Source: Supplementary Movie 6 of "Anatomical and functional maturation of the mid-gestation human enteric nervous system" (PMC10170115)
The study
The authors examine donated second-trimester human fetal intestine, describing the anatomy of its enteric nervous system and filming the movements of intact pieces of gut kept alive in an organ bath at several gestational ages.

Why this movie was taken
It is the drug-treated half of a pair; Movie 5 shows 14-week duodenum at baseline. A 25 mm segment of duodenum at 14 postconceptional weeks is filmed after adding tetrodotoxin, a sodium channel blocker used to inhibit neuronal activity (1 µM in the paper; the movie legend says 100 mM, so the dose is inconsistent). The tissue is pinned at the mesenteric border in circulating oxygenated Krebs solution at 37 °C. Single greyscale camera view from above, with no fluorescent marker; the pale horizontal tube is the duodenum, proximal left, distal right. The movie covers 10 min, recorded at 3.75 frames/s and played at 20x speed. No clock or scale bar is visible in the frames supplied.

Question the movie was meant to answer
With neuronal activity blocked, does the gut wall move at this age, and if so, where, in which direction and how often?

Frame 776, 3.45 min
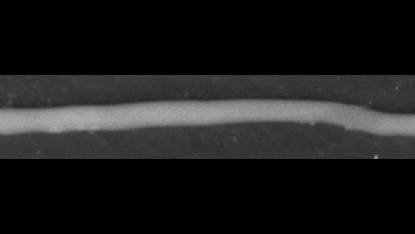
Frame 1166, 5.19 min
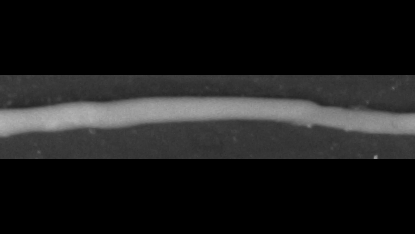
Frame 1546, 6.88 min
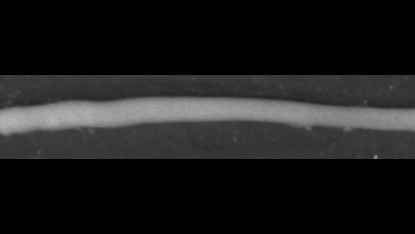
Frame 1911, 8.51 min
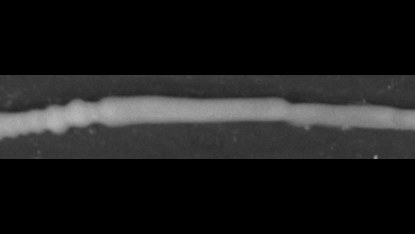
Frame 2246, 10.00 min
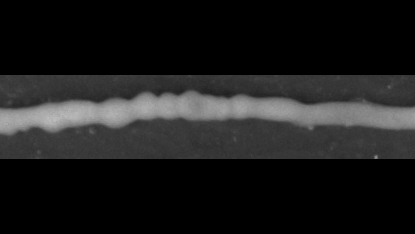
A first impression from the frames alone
Contracting territory spreads several times more slowly than the rings it contains. Seen: from about 7.9 min the smooth middle is eroded from both sides. The proximal leading edge advances roughly four tube widths in under two minutes, while single rings travel about one width in 5-6 s. Successive rings therefore seem to penetrate farther before dying, so there are two speeds: a fast phase wave and a slow recruitment front. Inference: each ring may condition the wall ahead (stretch by displaced fluid, calcium loading, progressive coupling or a diffusible signal), lowering the threshold for the next. Tetrodotoxin-insensitive slow recruitment in human fetal gut would be worth describing. A slow bath-wide change, such as drug wash-in or warming, could also extend ring range, but would not obviously give two sharp advancing edges.

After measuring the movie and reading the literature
Gut contraction zones spread slower than their rings
In one 14-week human fetal duodenum, the zone of ring contractions spreads into the quiet wall about five times more slowly than each ring travels, and the quiet wall widens just before it is taken over, with or without the nerve blocker; what drives the spread is untested.

The cause of the spread could not be tested: these movies have no drained lumen, pressure, calcium or gap-junction data. The kinematics are clear.

The 14-week duodenum under tetrodotoxin is mostly smooth, then taken over by rings from two sides. The edges advance at 0.97 and 0.94 px/s while rings inside run at 4.6 and 4.3 px/s. The edge moves forward over successive ring cycles, with a distal stall; the proximal trend holds in four of five threshold sets, and a stationary edge in Movie 1 gives zero slope. Following individual rings was erratic, so the statement holds for the cycle-averaged edge. The front does not jump all at once, which was the reader's main refutation test.

The drug is not the cause. Baseline Movie 5 shows the same wedge, slower (0.32 and 0.21 px/s), with similar starting sites and meeting point. That makes four of four fronts in two movies, but probably one specimen.

In all four, wall about to be recruited widens by 1.1 to 2.1 px over the preceding minute, more than shifted times give in three and borderline in one. Its small oscillation is nearly in phase along the tube, more like passive pressure than a ring, although electrical waves below contraction threshold would be invisible. In Movie 6 the middle gains volume as the ringed flanks lose it (r=-0.96). In Movie 5 the balance is poor (r=-0.43, and the whole segment loses about as much as the middle gains), and quiet periods show correlations of either sign. Fluid displacement is thus plausible, not demonstrated.

The widening could be the conditioning stretch the reader proposed, or only fluid piling up. Movie 8 argues that stretch is not enough: a strongly widened segment stays silent for minutes and drifts proximally, one ring field gaining and the other losing. Its advancing edge has no pre-widening, and at the losing edge rings fade slightly before the wall widens. That tissue is 18 weeks old, so it limits rather than settles the 14-week case. A fixed excitability gradient under a slow general rise also predicts moving edges and remains open.

The paper plots the wedge in Fig. 2c and similar fields in Supplementary Fig. 2; passages read measure ring frequency only. The nearest opened paper, on chick embryo gut, describes the same kind of myogenic rings without a slow front in the passages read. This is a real secondary feature of known myogenic ripples, new as a measurement, with its mechanism open.

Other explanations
1. Each ring conditions the wall ahead (reader's idea), about 25%. For: pre-widening in 4 of 4 duodenal fronts at 14 weeks. Against stretch alone: in Movie 8 wall stretched by about 5 px stays silent for minutes, the advancing edge there shows no pre-widening, and a Movie 1 edge stays put while rings keep arriving. Calcium loading or coupling: untested.
2. A fixed excitability gradient crossed by a slow tissue-wide rise, about 20%. For: two distant sites start within about half a minute in both duodenal movies, and seeds and meeting points are similar (x about 90 and 285-300, meeting 185; versus 70 and 292-300, meeting 200). It can give sharp moving edges, contrary to the reader. Against: Movie 8 edges move the same way, one field gaining and one losing.
3. Drug wash-in, under 5%: same wedge before drug.
4. Artefact, under 5%: visible by eye, present in width and intensity, stationary edge gives zero slope.

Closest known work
Nearest opened: PMC5319669 (passages): chick embryo gut, TTX-insensitive myogenic waves travelling both ways, nucleation and annihilation. Same ring behaviour; no slow growth of the active field in passages read.
PMC9465477 (opened in full): simulated refractory smooth muscle; nucleation sites drift with or without TTX and a rostral pacemaker 'progressively' invades the map. Differs: it displaces other waves, not quiet wall.
PMC11903454 (passages): chick caecum, waves vanish after limited range; passing waves slow the latent rhythm over days, opposite sign.
PMC8874353 (passages): chick wave origins, shifted by TTX; no front speed seen.
PMC7817771 (passages): adult mouse clusters and gaps with a distension cycle and no simple diameter threshold; clusters abolished by TTX, unlike here.
PMC11458798 (passages): mouse embryonic calcium waves; single-wave speeds.
PMC4740389: abstract only. PMC6826228 (embryonic peristaltic reflex): could not be opened, so prior stretch results there are unchecked.
Left as new: a measured edge speed separate from ring speed, and widening before recruitment, in human fetal duodenum.

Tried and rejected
Single-trough tracing from the seed: erratic, disturbed by in-phase oscillation, filter edges and chevron apices. Seed-outward tracking failed in Movie 5; replaced by tracking from the smooth middle. Ring speed at the proximal front of Movie 5 is unreliable: 15.9, 11.7 and about 7 px/s, so its ratio ranges from about 31 to 77 and is excluded. Movie 8 ratios of 54 and 69 concern a drifting wide segment at another age and are not pooled. Lag correlation of ringed and smooth volumes: inconclusive. Volume conservation as a general rule: rejected, it held in 1 of 2 movies.

